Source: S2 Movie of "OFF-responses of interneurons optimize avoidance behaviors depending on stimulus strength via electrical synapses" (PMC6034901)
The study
The authors ask how C. elegans chooses among avoidance behaviors when a noxious stimulus is weak or strong, and which neuronal transcription factors matter. They score short reversals (backward movement with 1 to 2 head swings), long reversals (3 or more) and omega turns (reorientation of at least 135 degrees following backward movement).

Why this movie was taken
It shows mutants lacking lin-32, an atonal-homolog transcription factor gene, under optogenetic stimulation. The worms express the light-gated channel ChR2(H134R) in the ASH nociceptive sensory neurons; the lite-1 mutation is in the background to limit the worm's own response to light. Adults move freely on an agar plate and are seen in grayscale; no fluorescent signal is being read out. In this assay, blue light (CFP filter) is aimed at the head for 2 s. Printed labels give the intensity: the first frame says 12.5% CFP, the last 100% CFP, so clips appear to follow one another. The caption says 25% for the weaker light, so that value is uncertain. No clock, frame interval or scale bar is given.

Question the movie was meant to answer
How, if at all, do lin-32 mutants move when ASH is activated by weaker or stronger light?

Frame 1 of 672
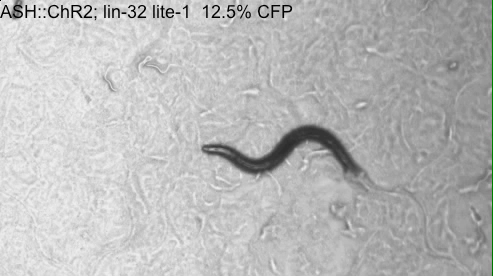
This adult lin-32 mutant appears poised in forward crawling, before any visible avoidance. Its body holds a shallow S-wave, its head, with the pale pharynx running down the middle, is extended, and a sinuous groove in the agar trails from its tapering tail, as expected if it arrived head first. One frame cannot show direction or whether the blue light is on.

The worm crawls on its side, with alternating dorsal and ventral muscle contractions passing a bend along the body. From other work, B-type motor neurons, promoted by AVB and PVC, drive forward waves, while AVA, AVD and AVE drive A-type motor neurons for reversal. The ASH neurons sense noxious cues in the head and excite this backward circuit, largely through glutamate. Interneurons such as AIB and RIM shape the reversal, and head and neck motor neurons help produce the deep ventral bend of an omega turn.

Here ChR2 depolarizes ASH directly, bypassing natural sensory transduction, so light intensity stands in for threat strength. LIN-32 is a proneural bHLH factor that helps specify several neuron types; its loss could alter ASH, its downstream partners, or both. The test is whether weak light (labelled 12.5%) and strong light evoke reversals of different length, or turns.

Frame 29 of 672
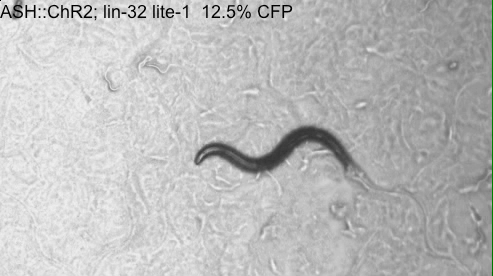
The worm is crawling forward slowly, so the backward circuit has not yet taken over. Its nose advances by roughly a body width and its head curls progressively to one side, while the rest of the body slides along almost the same path and the tail follows out of its old position. This confirms the head-first direction that the first note could only infer from the groove.

The head is starting the next half-wave: it bends opposite to the curve just behind the neck and to the same side as the mid-body bend. Head and neck muscles on the inner side are probably shortening as those opposite relax. In forward crawling, B-type motor neurons sense the bend ahead of them and pass it tailward, so this head bend should set the path for the body.

The movement is too gradual to suggest an avoidance response. No lit patch has appeared on the agar around the head, so ASH is most probably still unlit and this is the worm's baseline: its tail slips forward at about 0.7 body widths per second, if the movie runs near 30 frames per second.

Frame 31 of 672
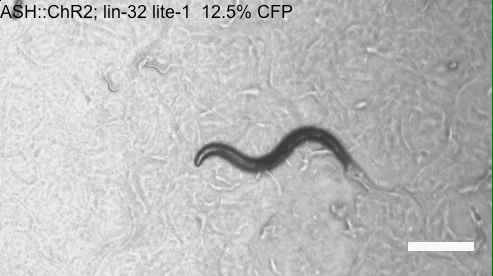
The light has just reached the worm, which has not yet responded. A round patch of agar around its front half and the body inside it lighten slightly, in the same frame in which a solid bar appears, so the bar marks the start of the pulse. The head bend, body wave and tail position are nearly unchanged, with no backward slip, so the backward circuit has not visibly taken over.

The slow forward crawling seen earlier was therefore a baseline before stimulation, rather than a weak response that failed to reach threshold. The lit patch covers the nose and well beyond it, so ASH lies in the light, along with much of the body.

From other work, ChR2 opens within milliseconds of blue light and lets in cations that depolarize the cell. A reversal comes later, because ASH must release transmitter, AVA and its partners must be driven strongly enough to engage A-type motor neurons, and forward drive must fall before muscle reverses the wave. Stillness this soon therefore says nothing yet about whether losing lin-32 impairs avoidance.

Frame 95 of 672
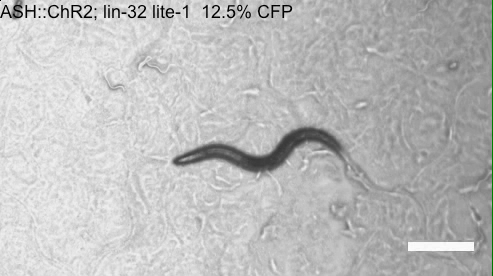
The worm keeps creeping forward through the light without reversing, so the backward circuit has still not visibly won control. Its tail slips forward along the existing path while the main body bends stay almost fixed on the agar, as expected when a forward wave travels tailward at about the speed the body advances. The nose gains most ground early, partly because the curled head straightens, and in the second half of the interval the tail's slip falls to roughly half its earlier rate.

The head makes small, separate movements: it uncurls, the tip tilts slightly the other way, dips back, and straightens again. These look like exploratory head bends, probably driven by head motor neurons such as SMD and RMD, rather than withdrawal.

The bar and the lit patch have both stayed on throughout, with the nose inside the patch. Weak ASH activation has so far failed to trigger reversal, through weak ASH output, poor recruitment of AVA and its partners, or persistent forward drive. The slowing could be a slight brake on forward drive or ordinary variation, and this worm alone cannot assign it to lin-32 loss.

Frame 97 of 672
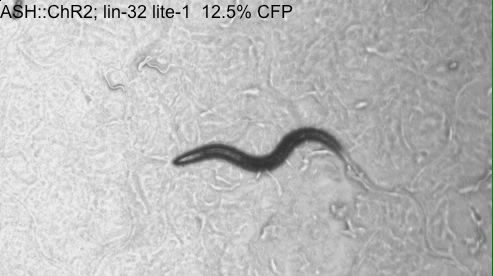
The worm does not visibly move over these two frames: its nose, body wave and tail hold their places, so neither a reversal nor a turn has begun. The input to ASH has just ended, because the lit patch and the lightening of the body vanish together with the bar after about 65 frames. That would be roughly 2 s at about 30 frames per second, although the frame rate is not given.

This lin-32 mutant therefore crept forward through the whole weak pulse without its backward circuit visibly winning. In the authors' control movie, a worm with lin-32 intact begins backing within about 0.2 s of the same 12.5% light and retreats by about two body widths, so this dose can evoke backing when the gene is present. From other work, ChR2(H134R) closes within tens of milliseconds of light-off, so ASH should be repolarizing now. A delayed reversal would have to come from activity lingering in AVA or its partners. The failure could lie in ASH or downstream, and one worm of each genotype cannot settle even whether it is typical.

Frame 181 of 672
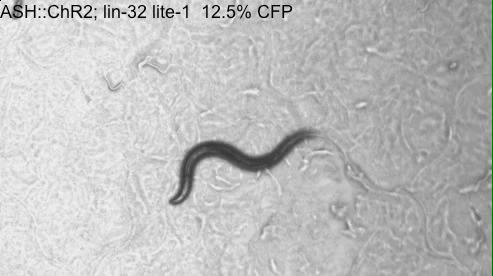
The worm keeps crawling forward after the pulse and steers into a bend, with no delayed reversal. The head curls sharply to one side early on. The nose then advances along this new heading, the neck follows around the bend, and the tail draws forward by about two body widths, roughly twice as fast as late in the light and close to its pace before stimulation. The mid-body bend stays nearly fixed on the agar, so a forward wave is still passing tailward.

Head and neck muscles on the inner side of the curve probably shorten first, and B-type motor neurons then carry the bend back along the body. By the end the nose tip swings the opposite way, starting the next half-wave. This is not a scored omega turn: no backward movement came before it, and the heading changes by only about a right angle.

Any activity lingering in AVA or its partners was therefore too weak to produce a visible reversal. The recovered speed would fit release from a slight brake during the light, but ordinary variation fits too, and the steep bend could be ordinary steering.

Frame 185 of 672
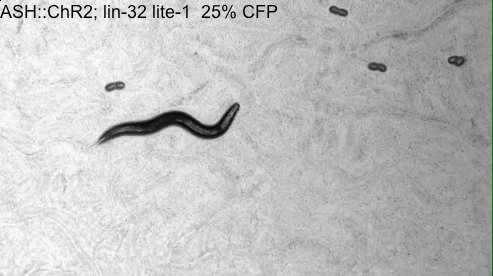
The first trial ends without a reversal: the worm barely moves in its last frames, its nose tip still bent into the next half-wave. The movie then cuts to a separate trial on a different patch of agar, labelled 25%, so the abrupt change of posture and heading is not behavior. Whether this is the same lin-32 mutant is unknown.

In the new trial the worm appears poised before stimulation. Its blunt head, with paler contents ahead of the dark gut, bends to one side of a shallow body wave, and a faint track trails from its pointed tail, suggesting that it arrived head first under B-type motor neuron drive. It is nearly still over these two frames, and no bar is showing, so ASH has probably not yet been lit.

The 25% label matches the caption's weaker light, so the 12.5% trial was probably an additional, lower dose. If brighter light opens more ChR2, ASH should depolarize more here, testing whether the earlier silence was merely subthreshold.

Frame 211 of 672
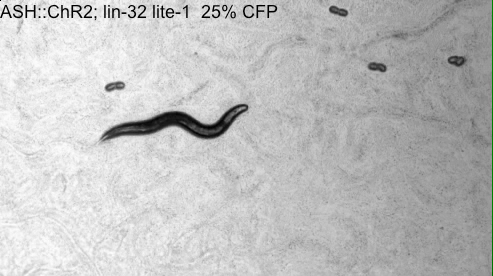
The worm is creeping forward before any sign of stimulation, with the forward circuit in control. Its tail slides ahead along its path by about a fifth of a body width, mostly in the second half, and its nose gains a little ground, while the mid-body bends stay almost fixed on the agar. That confirms the head-first direction inferred from the track.

The head moves most. Its tip swings away from the neck bend early on, partly straightens, then bends back the same way, so the worm is probably combining small exploratory head movements with the start of its next half-wave. From other work, RMD and SMD motor neurons can bend the head while B-type motor neurons propagate the slower body wave.

No bar or lit patch has appeared, so ASH has probably not yet been lit and these head bends are not evidence of a response. They provide this trial's baseline: if 25% light drives the backward circuit, the tail should stop slipping forward and the body should back along its path.

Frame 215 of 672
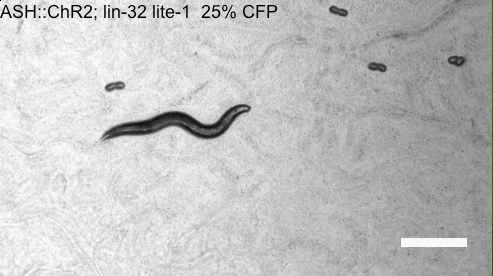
The worm is still in forward crawling as the 25% pulse begins. The bar reappears together with a round lit patch centred near the head, and the inside of the body lightens more than it did at 12.5%, as a brighter light should make it. The nose gains a sliver of ground and the tip bends a little further in the direction it was already turning, while the tail slips forward by about a tenth of a body width. This continues the baseline movement, so it is not evidence of withdrawal.

Only about three frames have passed since the light came on, roughly 0.1 s if the movie runs near 30 frames per second. ASH should already be depolarized by ChR2, probably more strongly than at 12.5%. Its transmitter must still push AVA and its partners past the point where A-type motor neurons override the forward wave, so the lack of backing is not yet a failure. The informative sign will be whether the nose retreats and the tail leads during the rest of the pulse.

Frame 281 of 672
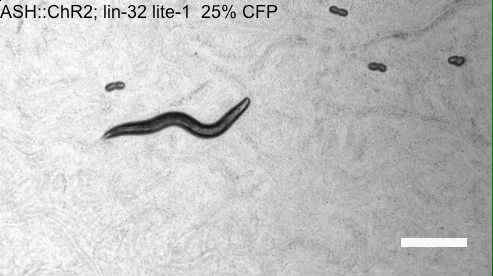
The worm stalls during the 25% pulse, but its backward circuit does not visibly take over. Its tail slips forward for only about another 0.2 s after the light comes on, then holds for the rest of the interval, while the body bends stay in place. Its nose gains almost no ground, and the tail never leads the body back along its path.

The head abandons the half-wave it was starting: the bent tip straightens within the first third of the interval, dips briefly toward its old side near the end, then straightens again. Small head bends therefore continue while travel stops.

The stop comes within about 0.3 s of light-on, which suggests that ASH input is weakening AVB-driven forward drive without pushing AVA and its partners far enough to engage A-type motor neurons. A spontaneous stop remains possible, since this worm was already creeping and this is one trial. The pulse has now lasted about as long as in the first trial, so it is probably near its end, and only a delayed reversal could still count as backing.

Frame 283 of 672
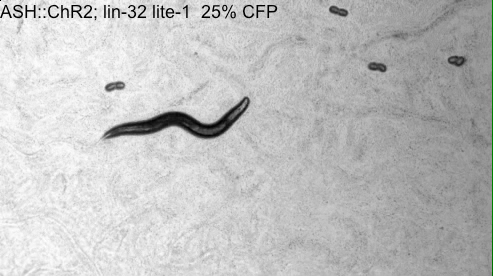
The worm holds its place as the 25% pulse ends: its body bends and tail do not visibly move, and its nose tip shifts by only a sliver, with no backing along its path. The bar, the lit patch and the lightening of the body vanish together after nearly the same number of frames as in the first trial, as expected for a fixed light pulse.

With the light off, ChR2 should be closing and ASH repolarizing, so direct drive onto AVA and its partners should be fading. Doubling the labelled intensity has therefore not produced a visible reversal during the pulse, although travel stopped. In the authors' control movie, a worm with lin-32 intact starts a small retreat, of somewhat less than a body width, about 0.3 s into the same 25% light. What this mutant does next could help: resumed forward crawling would fit, but not prove, a transient brake on forward drive, while backing would point to activity outlasting the light. The contrast with the control fits a weaker link from ASH to backing without lin-32, but it rests on single worms.

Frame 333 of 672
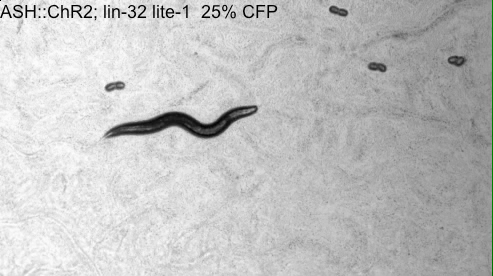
The worm shows no delayed reversal after the 25% pulse; instead its head restarts the half-wave that stalled during the light. Starting shortly after the bar vanished, the head swings away from the neck's previous line, opposite to the curve behind it, and holds that bend. Late in the interval the nose tip re-extends while the neck stays bent. The neck bend could be the leading edge of a new forward wave, with a smaller tip movement, probably driven by RMD or SMD, layered on top.

Forward travel begins again only feebly. The tail holds for roughly 0.8 s after light-off and then slips forward by a little over a tenth of a body width, while the mid-body bends stay in place, so B-type motor neurons are not yet moving the body much. A stall that began just after light-on and eased after light-off fits release from a transient brake on forward drive, though a spontaneous pause cannot be excluded from one trial. Any activity left in AVA or its partners has not produced backing, even roughly 1.7 s after light-off if the movie runs near 30 frames per second.

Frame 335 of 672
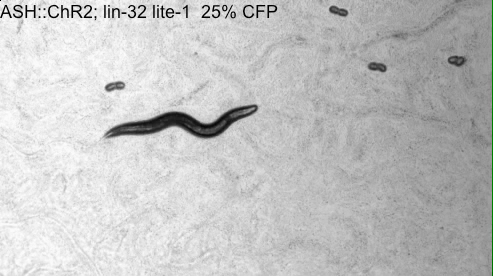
The worm is still paused after the presumed 25% pulse, with neither the forward nor the backward circuit visibly moving its body. Over these two frames the tail and mid-body bends hold their places, and only the nose tip moves, swinging slightly further out of the recent head bend so that the head lies straighter along the neck.

This continues the re-extension noted just before. Head muscles on the inner side of the bend are probably relaxing as those opposite shorten, under motor neurons such as RMD or SMD, while the B-type motor neurons behind them produce little travel. The head bend may therefore have been a small exploratory swing rather than the leading edge of a new forward wave, as the last note suggested; a bend passing tailward would decide it. Such a small head movement, with no backing, is not a delayed avoidance response.

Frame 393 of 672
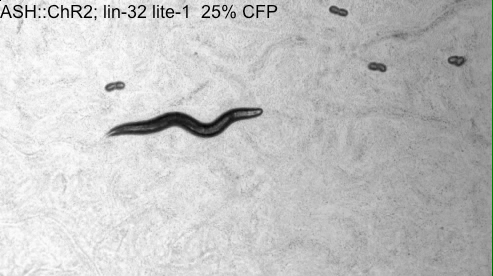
The worm makes another head swing while its body creeps forward only slightly, so its backward circuit still has not visibly engaged. The nose curls progressively to the side opposite the curve behind the neck, hooks most sharply about two-thirds through the interval, then re-extends faster than it bent. The mid-body bends stay in place throughout, and the tail slips forward by roughly a fifth of a body width.

Muscles on the inner side of the head probably shorten and then relax as the opposing side takes over, under motor neurons such as RMD and SMD. Because the sharp curl unwinds without travelling along the body, it supports the exploratory reading. A shallow bend does remain at the neck, so B-type motor neurons may be starting to pass on a weak, slow forward wave.

By now, perhaps 3 to 4 s after light-off, a delayed ASH-driven reversal looks increasingly unlikely. The slow forward slip has returned, somewhat weaker than before the pulse, which fits a stall that was confined to the light and its immediate aftermath; one worm cannot show that the light caused it.

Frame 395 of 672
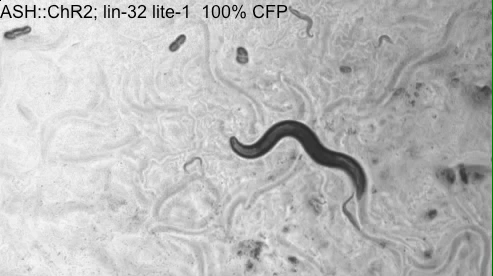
The 25% trial ends with no reversal visible, so lin-32 mutants have shown no backing at either lower dose, where the authors' control worms backed within about 0.3 s. The movie then cuts to a 100% trial on a more heavily tracked plate with small larvae, so the new posture and heading are not behavior. Whether this is the same adult is unknown.

This worm appears poised before stimulation. Its blunt, slightly paler head is already hooked opposite to the curve behind it, and deeper bends run back to a tapering tail, so it is probably starting a half-wave of forward crawling. One frame of this trial cannot show direction, and no bar is present, so ASH is probably unlit and the hook is not an omega turn.

Full light should open more ChR2 and depolarize ASH more strongly. Prompt backing now would suggest that ASH can still recruit AVA and its partners without lin-32, making a raised threshold for weak input more likely than a broken avoidance circuit.

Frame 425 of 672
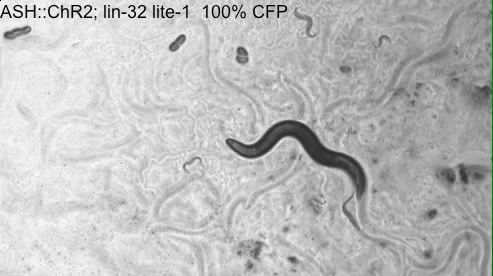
The worm is resting between forward and backward movement, and only its head is active. The hooked head holds and tightens very slightly at first, then uncurls over the rest of the interval, so the nose ends up pointing more nearly ahead and extends by a fraction of a body width. The deeper body bends and the tail hold their places. Head muscles on the inner side of the hook are probably relaxing as those opposite shorten, under motor neurons such as RMD and SMD.

Because the hook unwinds at the head instead of passing tailward, it was probably an exploratory swing rather than the start of a forward half-wave, as the last note suggested. B-type motor neurons are not visibly moving the body.

No bar has appeared, so ASH is probably still unlit and this is baseline. A nearly stationary worm is a useful starting point: with little forward travel to overcome, any backing under full light should be easy to see as the nose retreats and the tail leads.

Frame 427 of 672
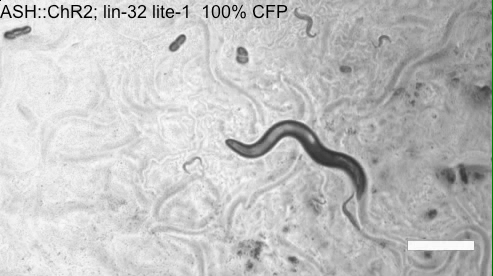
The worm has not yet moved in response, but strong light has just reached ASH. As the bar appears, a round patch of agar around the head and front half lights up, and the inside of the body within it suddenly lightens to around the mid-body, while its outline stays dark and its posture barely changes. A change this fast without movement is the light itself, perhaps exciting gut autofluorescence, and not neural activity. The same patch marked the two weaker pulses, more faintly at each lower dose, so ASH really did receive graded light; it also means that the light covers more than the head.

At full intensity, more ChR2 should open and ASH should be depolarizing already. With the nose, body bends and tail holding their places within about two frames, AVA and its partners have not visibly engaged A-type motor neurons, but it is too early to call this a failure. Because the worm was nearly stationary just beforehand, backing during the pulse would stand out from its baseline.

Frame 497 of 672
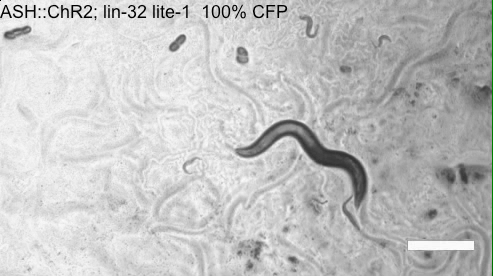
The worm begins to back up late in the full-strength pulse, the first sign in this movie of the backward circuit taking control. For about four-fifths of the interval its body wave and tail hold while its nose extends very slightly. The nose then retreats abruptly by nearly a body width, leaving a fresh groove ahead of it, as the tail pushes backward by roughly half a body width; most of this takes about 0.3 s and is already slowing before the light ends. Because nose and tail move together along the existing track, this is mainly travel, with some straightening of the head.

ASH has probably now driven AVA and its partners far enough to engage A-type motor neurons. That would mean lin-32 loss has not abolished this route, favoring a raised threshold or weak recruitment over a broken circuit. The onset, about 1.5 to 2 s into the light at 30 frames per second, is very late: in the authors' control movie a worm with lin-32 intact backs within about 0.2 s of the same light and covers several body widths before it ends. A slow build-up to threshold would explain the delay, although a coincidental spontaneous reversal remains possible. The backing is still too short to score with confidence.

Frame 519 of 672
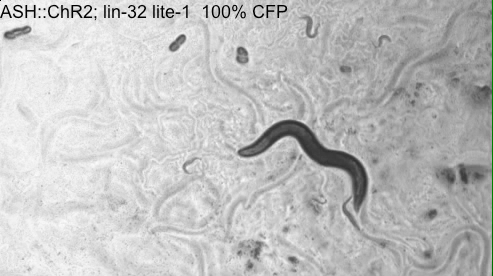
The worm's backing dies away as the light ends, so the backward circuit is losing even its weak control. The inside of its body darkens and the lit patch on the agar vanishes as the bar disappears, within the first few frames. The tail pushes rearward mainly over the next 0.3 s and then almost stops, for a net shift of only about a fifth of a body width; the nose stays almost in place while the head straightens, then draws back slightly. The body bends barely change and no full head swing accompanies the movement, so this is not yet a clear short reversal.

ChR2 should be closing and ASH repolarizing, so this brief carry-over probably reflects activity fading in AVA and its partners, with A-type motor neurons only weakly engaged. A strong reversal should have carried on after the light, as it does in the control worm at this intensity, which keeps backing and goes on to turn. A weak link from ASH to the backward circuit in this lin-32 mutant would fit, but a small spontaneous backing remains possible.

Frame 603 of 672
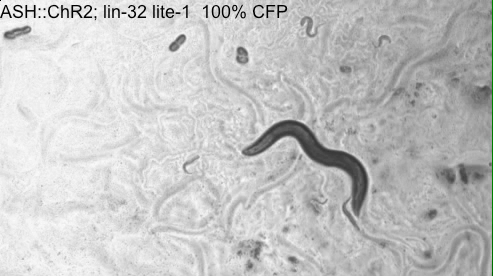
The worm mostly pauses after strong stimulation, then edges backward again late in the interval, so its backward circuit still produces only weak, intermittent movement. For about the first two-thirds, the body bends and tail nearly hold while the nose tip dips, lifts and dips again. These are probably exploratory head bends driven by RMD or SMD motor neurons, because they do not travel along the body. The nose then draws back by about a quarter of a body width as the tail pushes rearward by a similar amount, and the tip lifts once more.

With the light off for perhaps 3 s by then, ASH should be silent. This late creep could reflect activity persisting in AVA and its partners, but a spontaneous backward drift now seems at least as plausible. The tail has now backed by nearly one body width since the retreat began, about the size of the control worm's short reversal at 25%, but in separate steps rather than one bout. No omega turn follows, so strong light has so far evoked at most a feeble, delayed withdrawal in this lin-32 mutant.

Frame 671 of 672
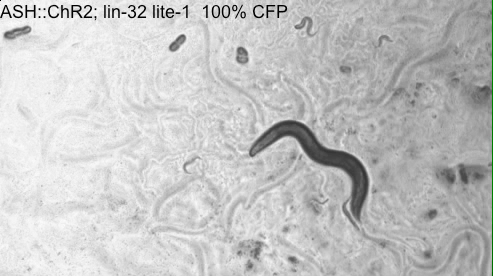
The worm continues its weak backward creep early in the interval and then stops, so the backward circuit never produces a long reversal. In the first half, the nose withdraws by roughly half a body width while the tail pushes rearward by about a third, so part of the nose's retreat is probably bending or slight shortening of the head. The body bends then hold, while the nose tip dips, re-extends slightly and dips again, probably through small RMD- or SMD-driven head bends.

This creep comes perhaps 3.5 to 5 s after light-off, when ChR2 should be closed, so either lingering AVA activity or spontaneous drift could drive it. Since late in the pulse the tail has backed by about 1.3 body widths in all. The control worm at 100% backs much farther and ends in an omega turn; this mutant's retreat is closer in size to the control's weak-light reversals, but slower and later.

Across the three trials, lin-32 mutants show no long reversal or omega turn, even at 100%. That fits impaired ASH output or downstream recruitment. The authors' liquid-drop movie shows lin-32 mutants making short and long reversals, so the motor machinery for backing is not lost. With one worm per dose, more animals and rescue are needed to attribute the weakness to lin-32.

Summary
*C. elegans* crawls by passing alternating dorsal-ventral muscle bends along its body. From other work, B-type motor neurons drive forward waves; ASH, through AVA and its partners, recruits A-type motor neurons to reverse them. Here ChR2 should depolarize ASH directly. The bar marks each light pulse: a round patch around the head and front of the worm lights up exactly while it is shown, more brightly at each higher dose. Each pulse lasts about 2 s at an assumed 30 frames per second.

At 12.5% (pulse about frames 31-96), the lin-32 mutant kept creeping forward, slowing somewhat late in the light, then sped up and steered into a bend by frame 181. At 25% (about 212-282), the worm stopped within about 0.3 s of light-on, made head swings, and began slipping forward weakly again from about frame 307 until the clip ended near frame 394. At 100% (about 426-498), a worm already nearly stationary held still for most of the pulse, then backed abruptly from about frame 484. It backed in small steps after light-off and stopped by about frame 645. In all, nose and tail shifted backward by only about one to two body widths. No omega turn occurred.

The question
In these clips, lin-32 mutants barely avoided: neither weaker pulse evoked backing (frames 31-181 and 213-393), and 100% light was followed by only late, small backing (frames 484-645), with no long reversal or omega turn. In the authors' control movie, worms with lin-32 intact backed at all three intensities, beginning within about 0.3 s, by about two body widths at 12.5% and somewhat less than one at 25%; at 100% the control made a long retreat that ended in an omega turn. The mutant's response to full light is thus closer in size to the control's weak-light reversals, and far slower to start.

The movie answers the descriptive question for these examples. The comparison fits a raised threshold or weaker drive from ASH to the backward circuit without lin-32, but the strong-light backing could still be spontaneous. With one worm per intensity and no rescue or no-retinal control, it cannot prove that lin-32 loss is the cause or place the defect in ASH or downstream.

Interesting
1. Backing at 100% began about 1.5 to 2 s into the light and continued in small steps, some seconds after light-off (frames 484-645). ASH drive may build slowly to threshold and AVA activity may outlast it, or the worm may drift spontaneously. Confidence is low. Another of the authors' movies labels short and long reversals in lin-32 mutants given liquid drops, so the backward motor program exists. Calcium imaging of ASH and AVA during light, with no-retinal controls, would show where drive is lost.

2. Forward slip stopped just after 25% light came on and returned weakly about 0.8 s after it went off (frames 213-393); at 12.5% slip also slowed late in the light and recovered. Weak ASH input might brake forward drive below the reversal threshold. Confidence is low to moderate, because the worms were slow and each dose has one trial. Speed aligned to pulse onset in many worms, with sham pulses and AVB imaging, would test it.

3. Head bends continued while the body paused (frames 283-393 and 519-671), and several unwound without travelling tailward. Head control therefore seems separable from body travel; I am fairly confident of the movements but not their cause. Tracking head and body curvature in control and lin-32 worms, then silencing RMD or SMD, would test it.

